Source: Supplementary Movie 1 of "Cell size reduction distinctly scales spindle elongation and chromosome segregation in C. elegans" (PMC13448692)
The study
The authors film living early C. elegans embryos with a lattice light-sheet microscope, follow the mitotic spindle poles and chromosomes in each cell, measure cell size, and ask how spindle and chromosome behaviour relate to cell size and developmental stage. They compare wild-type embryos with embryos made larger or smaller by RNAi.

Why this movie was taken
It is the wild-type reference recording, starting at the 2-cell stage. Green: centrosomes (GFP::γ-tubulin). Magenta: both the cell membrane (mKate2::PH domain) and the chromosomes (mCherry::histone), in one colour; the chromosome signal is weak. Upper panel: two-dimensional view, included to make the chromosomes visible. Lower panel: maximum Z-projection of the same embryo. Embryos were uncompressed, at 20 °C. Volumes of 80 planes were recorded every 10.3 s; the printed clock (h:min:s) runs from 00:00:00 to 02:51:29, so the 252 frames of this file average about 41 s apart. Scale bar 10 µm.

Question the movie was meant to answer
When and where do cells divide in the wild-type embryo, and how do centrosomes, chromosomes and cell size behave over successive divisions?

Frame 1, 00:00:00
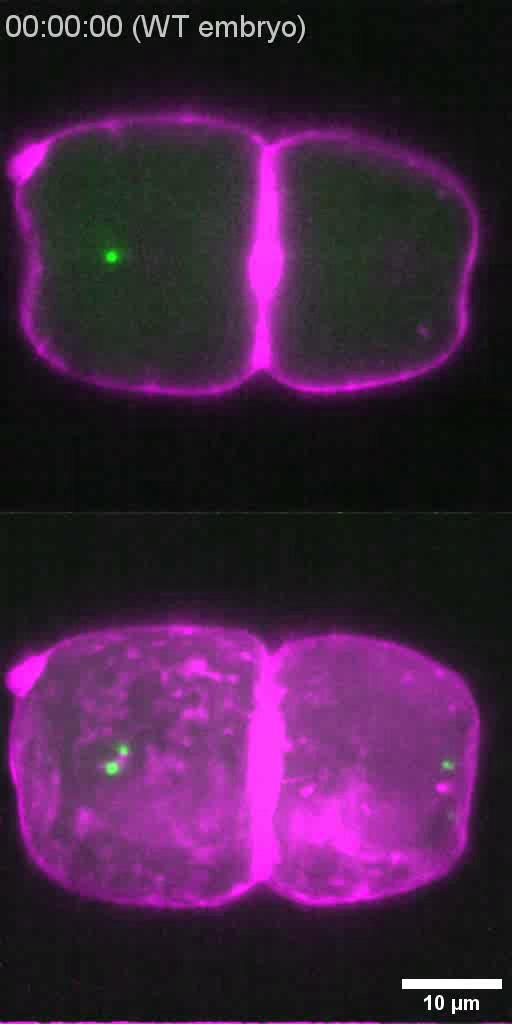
The first division has split the zygote into two unequal sisters, each now preparing for its own mitosis. The larger cell, about 24 µm long, is AB; the smaller, about 21 µm, is P1. The bright body at AB's outer end is probably a polar body, which would mark the anterior. PH-domain membrane label outlines both cells, and the thick swelling midway along their shared boundary is probably membrane left from cytokinesis, perhaps around the midbody.

Each cell inherits one centrosome, which duplicates. The pair then separates around the nucleus and recruits γ-tubulin to nucleate the microtubules of a bipolar spindle. Known work shows that polarity makes AB divide before P1, and that these cleavages occur without growth, so cells shrink each round. The recording can therefore relate spindle and chromosome behaviour to falling cell size and to stage.

Both cells appear to be in interphase. AB holds two compact γ-tubulin foci about 2 µm apart, so its centrosomes have duplicated and begun to gather γ-tubulin but have barely separated, on the side away from the new boundary; AB is therefore probably already past the start of its cycle. P1 shows one fainter focus, perhaps two, near its posterior cortex, where the first spindle's posterior pole would have ended up. No condensed chromosomes or spindle are evident, although the weak histone signal limits that reading.

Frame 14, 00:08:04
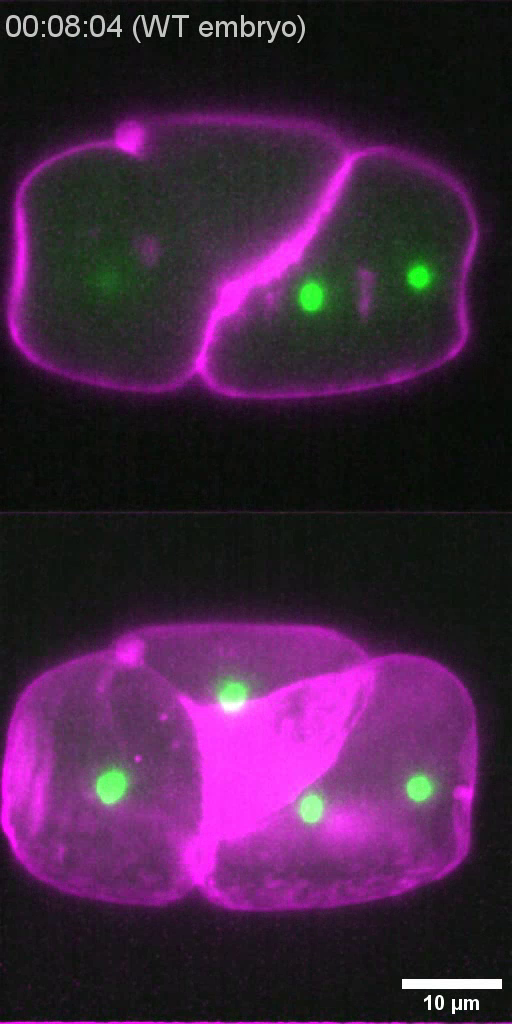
Both cells enter mitosis, with AB ahead: AB is now in late anaphase with cytokinesis under way, while P1 is at metaphase. γ-tubulin accumulates at all four poles, as expected when centrosomes mature to build spindles. P1's faint posterior signal proves to be its centrosome pair, which separates across the cell and then swings onto the anterior–posterior axis by about 5 min. In other studies, dynein-dependent cortical pulling drives this rotation. P1's histone-labelled plate now lies between poles about 11 µm apart.

AB rounds up early, bulging into P1. Its spindle stays roughly transverse until 6:41; then its poles move from about 9 to 15 µm apart in projection within 83 s, and the spindle skews. One future daughter, probably ABp, extends over P1, tilting their boundary and pointing toward the four-cell diamond, with the eggshell probably constraining the elongating cell. The polar body now sits in AB's surface notch, probably carried there by cortical flow toward the furrow. The sectioned view shows no complete membrane separating AB's daughters yet.

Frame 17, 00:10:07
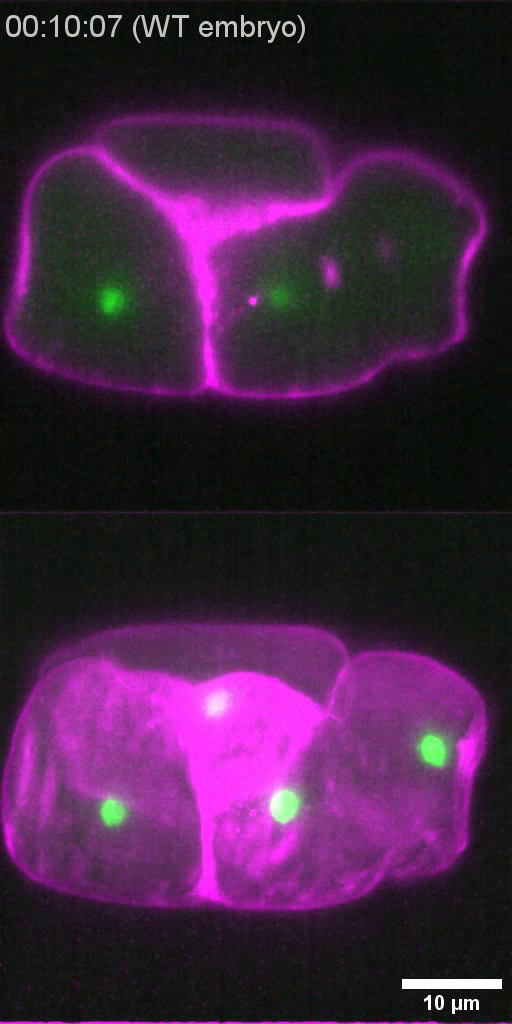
AB completes cytokinesis, apparently giving ABa and ABp, while P1 enters anaphase about two minutes or more behind AB. AB's furrow advances from its anterior–dorsal notch and meets the P1 boundary by 10:07 in this section; the gap in the partition also closes in projection, as expected of a constricting actomyosin ring. The polar body moves inward with the furrow, then becomes indistinct among the joined membranes. ABa's γ-tubulin focus shrinks, consistent with pericentriolar material being shed at mitotic exit.

P1 still holds one plate at 8:45, but two histone masses are visible by 9:26 and lie about 6 µm apart by 10:07. Its poles separate from about 11 to 16 µm, and the spindle tilts as the posterior pole shifts dorsally, probably through cortical pulling. A ventral indentation begins to separate prospective EMS from P2, but P1 remains undivided: this is a three-cell embryo.

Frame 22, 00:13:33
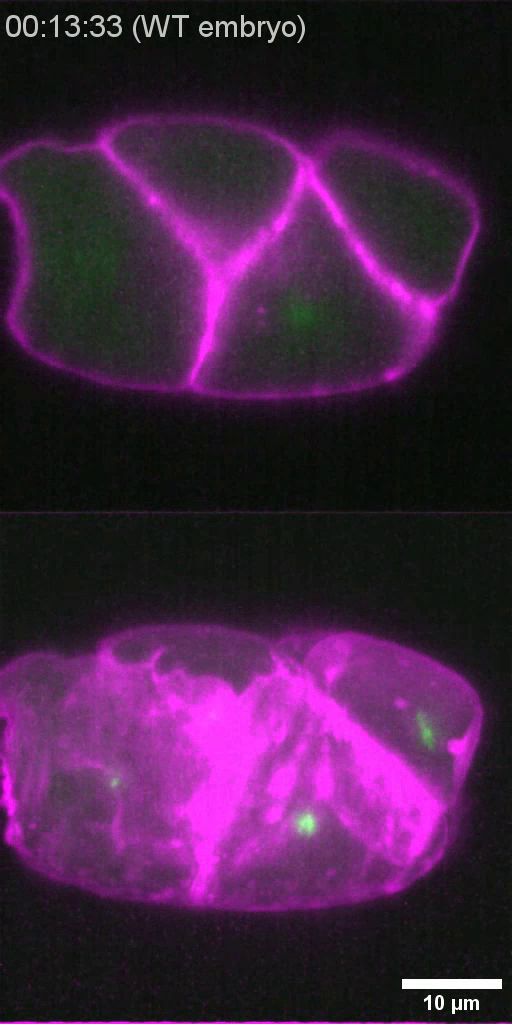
P1 completes cytokinesis, making this a four-cell embryo: ABa, ABp, EMS and the smaller P2. P1's furrow deepens mainly from the ventral side at 10:48, and a continuous membrane separates EMS from P2 in the section by 11:30. EMS's compact histone mass turns diffuse and fades by 12:11, as expected when chromatin decondenses and nuclei re-form.

γ-tubulin loss follows the order of division. ABa's focus shrinks to a speck by 12:52 and ABp's becomes indistinct, while EMS and P2 retain more signal. P2's centrosome stretches into a bar roughly parallel to the posterior cortex rather than simply shrinking. In the zygote, cortical pulling on astral microtubules flattens and tears apart the posterior centrosome; P2 probably repeats this.

ABp wedges ventrally between ABa and EMS, shortening their contact from about 15 to 11 µm and making EMS triangular: the diamond arrangement. ABp meets P2 only at a corner here; known work shows their contact carries Notch signalling. ABa's anterior surface dents late, cause unclear.

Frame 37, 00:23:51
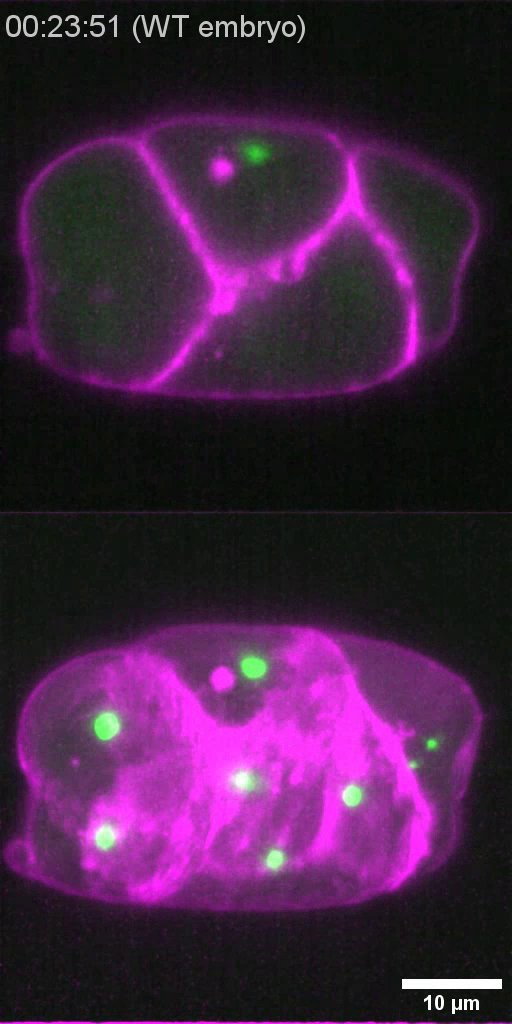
All four cells pass from interphase toward mitosis in order: ABa and ABp together, EMS next, P2 last. P2's stretched centrosome is gone by 15:37, and EMS's focus fades by 16:59, while ABa's new pair is already bright and separating, so centrosome disassembly and the next round of γ-tubulin recruitment overlap between lineages. In ABa a histone plate lies between the poles at 22:29. ABa and ABp poles then lengthen from about 7.5 to 11 µm by 23:51, indicating synchronous anaphase. EMS's poles mature after 20:25 and swing toward the anterior–posterior axis; known P2-derived Wnt/Src signals orient this spindle. P2 has only two tiny foci.

ABp rounds and gains a clear contact with P2 by 20:25, replacing the earlier corner and permitting Notch signalling. EMS later bulges into P2. The bright sphere inside ABp from 20:25 is probably the engulfed polar body: it stays compact beside one pole instead of joining the spindle.

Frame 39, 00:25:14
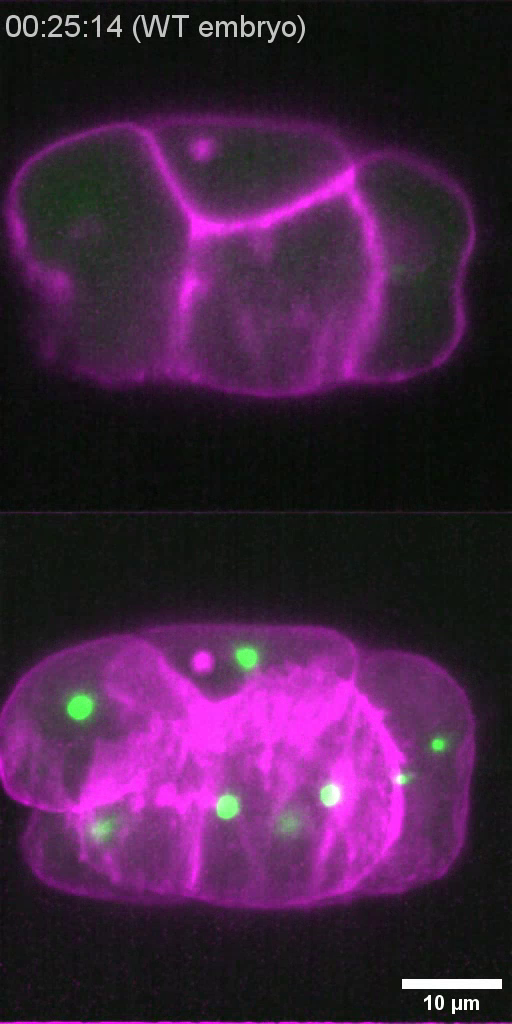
ABa and ABp progress through late anaphase together and begin to skew left–right, while EMS aligns its spindle. In projection, ABp's poles lengthen from about 11 to 17 µm and ABa's from about 11 to 12 µm. A furrow cuts into ABa from its anterior surface, but no complete partition is visible in the section. In both cells one pole moves anterior to its sister, and one of ABa's future daughters bulges forward. This matches the chiral skew that known work attributes to actomyosin torque and that gives the embryo its handedness; the anterior daughters would be ABal and ABpl. The trailing poles blur in both cells, perhaps because they lie deeper, so γ-tubulin loss is not established.

EMS rounds up against its neighbours. If I follow its poles correctly between frames, its spindle swings almost parallel to the anterior–posterior axis at a constant length of about 10 µm, so it rotates before anaphase. P2's centrosomes separate from about 3 to 5 µm and gain γ-tubulin, keeping it last.

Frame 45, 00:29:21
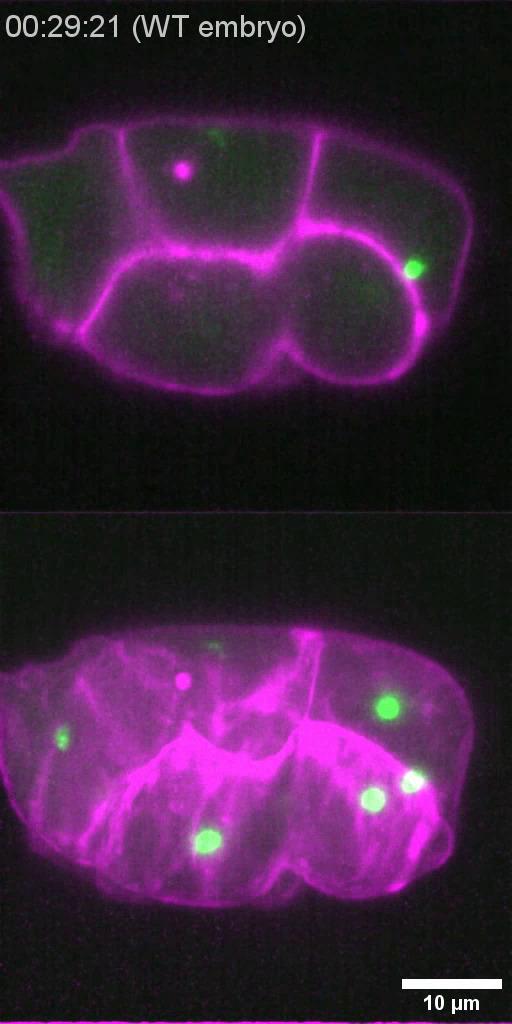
EMS goes through anaphase and begins cytokinesis as the AB cells leave mitosis. EMS's poles draw together from about 10 to 8 µm by 26:36, through metaphase shortening or tilt, then separate to about 17 µm by 29:21 along the anterior–posterior axis. This supports rotation before anaphase. A ventral furrow appears at 28:40 and soon deepens, joined by a dorsal notch; prospective MS is already larger than E, but no complete membrane separates them.

The partition dividing ABa looks continuous in section by 27:17; ABp's new partition cannot be traced. γ-tubulin shrinks to specks or fades at the AB poles, now including the trailing ones, as expected at mitotic exit.

P2 remains last: its nucleus stays a rounded, diffuse histone mass through 27:58, suggesting prophase, while its centrosomes gain γ-tubulin and separate from about 5 to 8 µm. One ends beside the EMS contact, probably attracted by a cortical cue there; known work places MES-1 at this contact. ABp's lineage also broadens its contact with P2.

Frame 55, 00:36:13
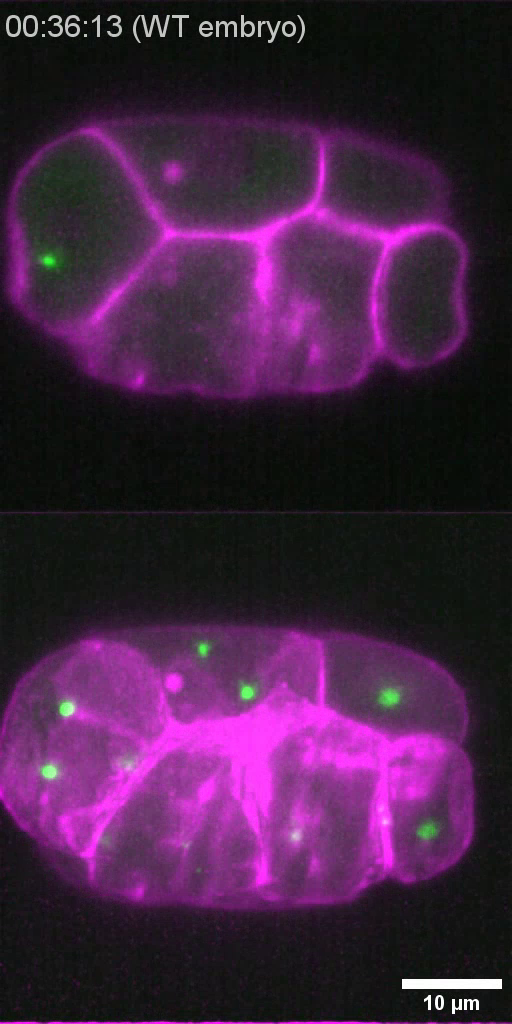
The embryo reaches the eight-cell stage as EMS and then P2 complete cytokinesis. A continuous membrane separates MS from E in section by 30:43, and γ-tubulin then dwindles to faint specks in both, consistent with mitotic exit.

P2, still last, elongates its spindle rapidly: its poles go from about 7.5 to 11 µm apart between 31:24 and 32:47, then to about 13 µm by 34:09, indicating anaphase. P2 stretches ventrally around E's posterior side, a posterior notch forms, and a partition looks complete by 34:50. The daughters are C dorsally and P3 ventrally, so the germline daughter ends up against E, in line with the known reversal of polarity in P2. Their γ-tubulin has begun to dim and spread.

The AB lineage is already starting another round. Paired foci in an ABa daughter and the polar-body-containing ABp daughter brighten and separate to about 6–7 µm by 36:13, probably around interphase or prophase nuclei. The other two AB daughters are not clearly traceable here.

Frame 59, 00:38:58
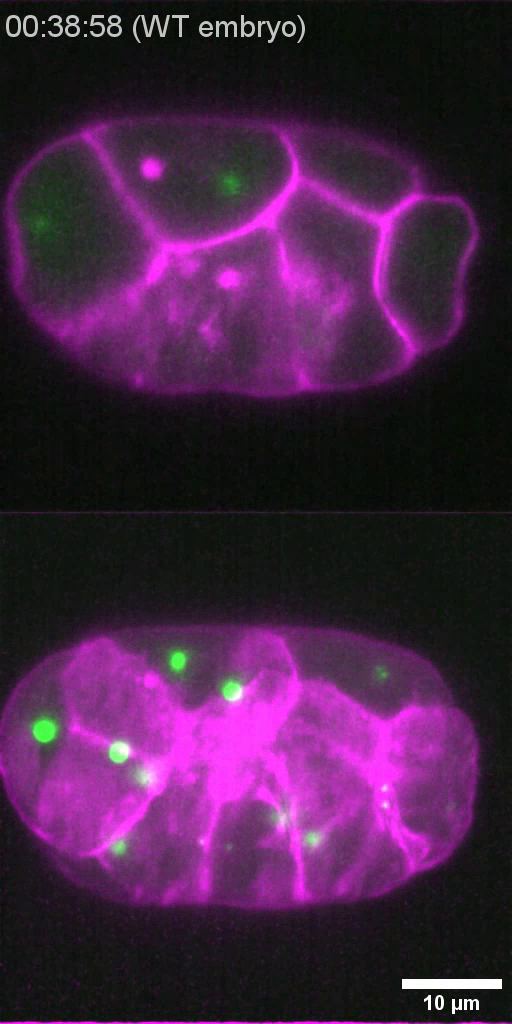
The AB lineage carries its next round deeper into mitosis: poles mature and spindles orient, without convincing anaphase. In the ABa daughter, two γ-tubulin foci swell and swing about 90° onto the anterior–posterior axis, mostly by 37:35. They stay about 6 µm apart during the swing, then reach nearly 8 µm, so orientation comes first, probably through cortical dynein pulling. The ABp daughter's poles brighten at a steady 6 µm. This cell also rounds up, drawing its dorsal contact with C forward. Two fainter pairs, one deep in the anterior half and one toward the E side, become clearer from 36:54; these are probably the other AB daughters, in near synchrony. Chromosomes are too faint to stage any of them.

C and P3 lose γ-tubulin, completing mitotic exit. E extends beneath P3, which shifts dorsally, and twin specks beside their contact may be E's duplicated centrosome. A compact body appearing in MS remains unidentified.

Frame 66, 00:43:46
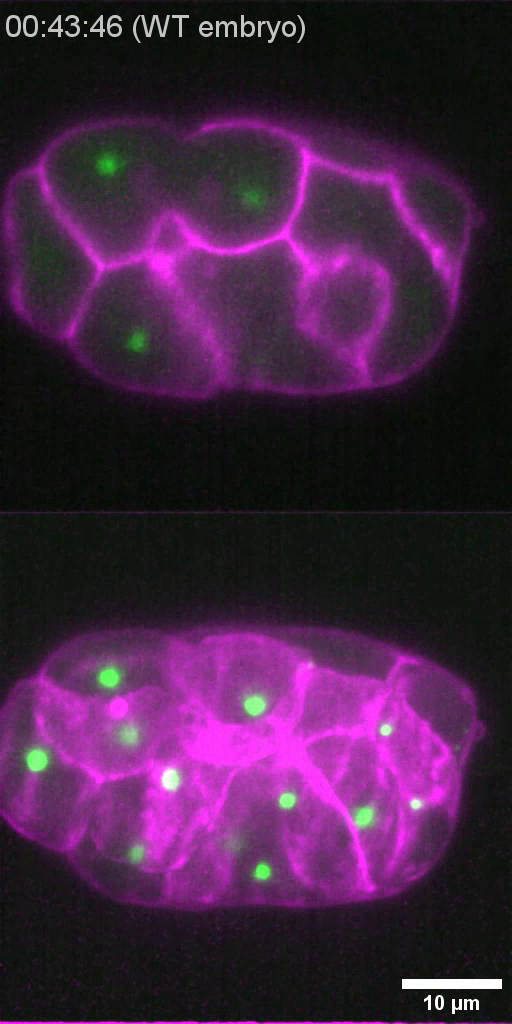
All four AB cells enter anaphase nearly together, keeping the AB lineage ahead. The polar-body-containing ABp daughter holds its poles about 6 µm apart through 40:20, reaches 9 µm by 41:42 and 12 µm just 41 s later, then slows to about 15 µm. Two faint histone masses separate by 43:05, and opposing dorsal and ventral indentations begin cytokinesis by 43:46. Poles in the other three also move from roughly 5–8 to 12–14 µm. Three spindles lie near the anterior–posterior axis, but the deep anterior one is almost perpendicular in projection. This identifies it as probably ABar, whose spindle is known to be turned by Wnt from C.

MS follows: its specks enlarge into bright poles about 7.5 µm apart without convincing anaphase. The twin specks separate from 2 to 8 µm while staying small, supporting their assignment to E, slightly behind MS. P3 flattens posterodorsally as E spreads beneath it, and shows no clear mitotic poles.

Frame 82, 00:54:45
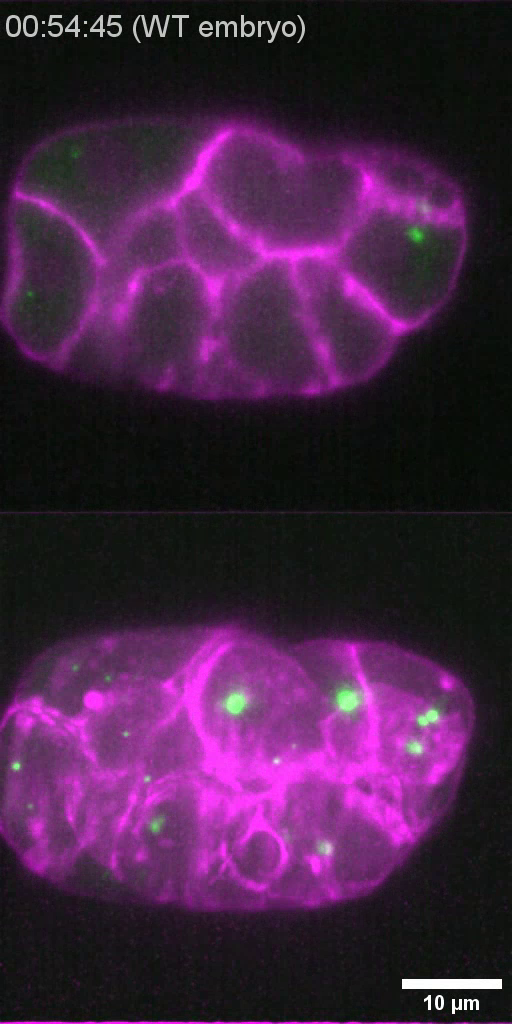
The embryo works through its cleavage order: the AB cells exit mitosis, MS then E divide, C follows, and P3 waits. The AB γ-tubulin foci fade by about 49 min; tiny specks, some in pairs, appear in the anterior cells by 54:45, probably next-cycle centrosomes.

MS's poles draw in from about 8.5 to 6.5 µm by 47:12, then reach about 10 µm by 49:16, indicating anaphase. E's poles hold near 7.5–8 µm until 49:16 and reach 10 µm by 49:57 and 12 µm by 51:19, between one and two minutes behind. Their growth from the twin specks confirms those belonged to E. E furrows from its posteroventral surface and a membrane separates Ea from Ep by 52:42; γ-tubulin then shrinks in the MS and E daughters.

C, starting from two dorsal specks, builds a spindle and rounds up. Its poles jump from about 6.5 to 11 µm after 52:42, and a dorsal notch begins cytokinesis. P3's centrosomes brighten and turn but stay within about 3 µm of each other in projection, close to Ep's fading dorsal pole, so no spindle has formed, consistent with the slower germline cycle. The small membrane ring near the MS daughters is unidentified.

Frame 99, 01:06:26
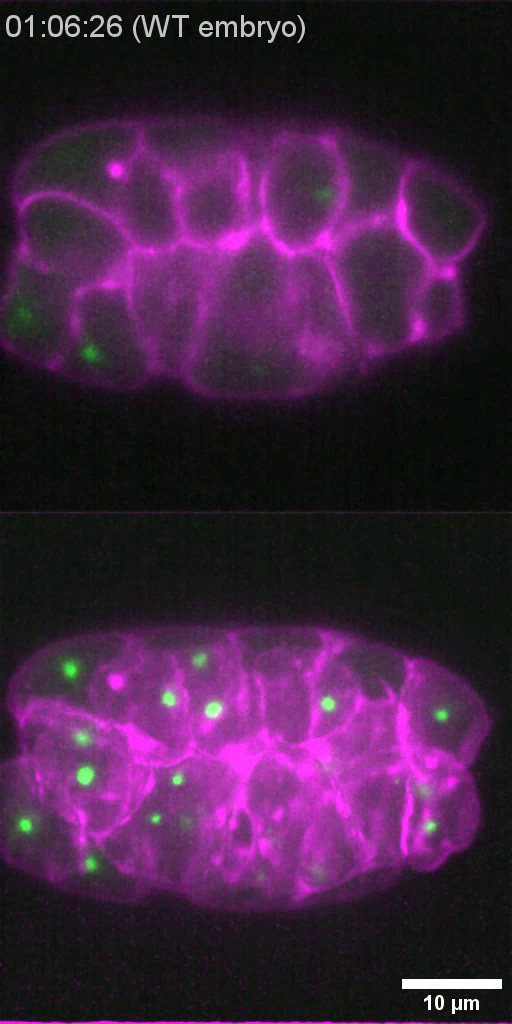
The AB lineage and P3 divide in the same window, while C finishes its division. C's poles reach about 13 µm at 56:49 and then fade, so it exits mitosis first. Paired specks in the AB cells mature into bright poles by 58:52. In two anterior cells the poles draw in from about 7.5–8.5 to 6–6.5 µm as histone plates form between them, indicating metaphase by 62:18. One of these plates has split into two by 63:00, which marks the start of anaphase. By 64:22 several AB spindles reach 10–12 µm, and new partitions follow by 66:26. This anaphase comes about 21 min after the previous AB one, and the final spindles are shorter than most of that round, as expected in smaller cells.

P3's poles lengthen from about 4.5 to 9 µm between 60:56 and 64:22, some 30 min after P2's anaphase. Its daughters appear unequal: probably D dorsally and the smaller germline founder P4 ventrally, beside the E lineage. The ring near the MS daughters narrows to a slit, perhaps a closing intercellular gap.

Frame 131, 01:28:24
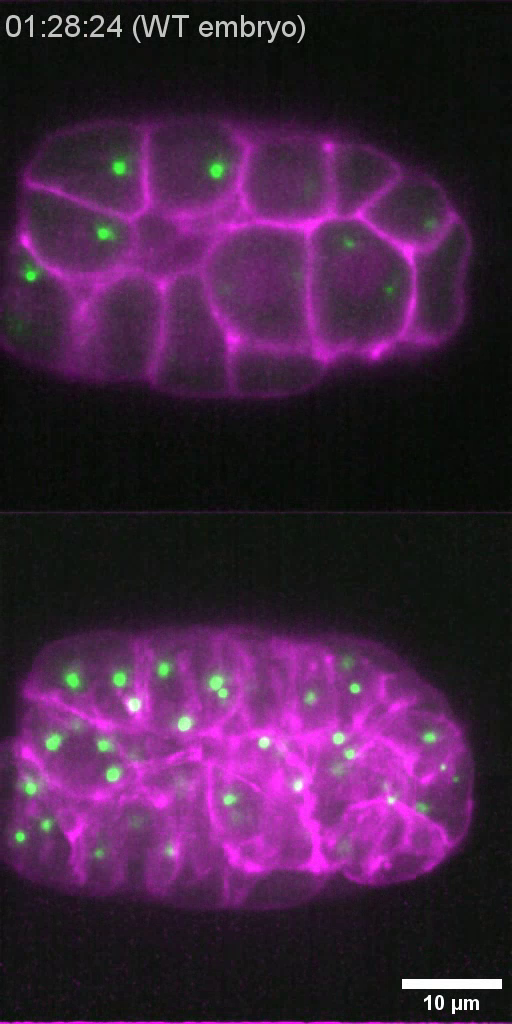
The embryo begins gastrulation while its lineages' clocks diverge. Both E daughters (Ea, Ep) stay undivided about 38 min after E's anaphase, with diffuse histone in their nuclei. They move inward: by 88 min a thin neighbour, perhaps MS-derived, separates Ea from the ventral surface, while Ep still lies near it. In known work, a delayed E-cell division accompanies myosin-driven apical contraction, with neighbours extending over the endoderm (PMC3583717). Ep's small γ-tubulin foci now flank its nucleus about 6 µm apart, so its centrosomes are preparing for mitosis.

MS's daughters divide first. Their two ventral spindles lengthen together from about 6–7 to 10–11 µm between 73 and 75 min, placing anaphase about 25 min after MS's. C's daughters follow: two dorsal spindles of 5–6 µm brighten by 81 min, stretch to about 8–10 µm by 84 min as the cells round up, and new partitions appear by 88 min. That is about 30 min after C's own anaphase.

AB γ-tubulin fades after mitosis, returns as paired specks, and by 88 min forms many bright poles without convincing anaphase. At least 24 min have passed since the last AB anaphase, so the cycle is lengthening.

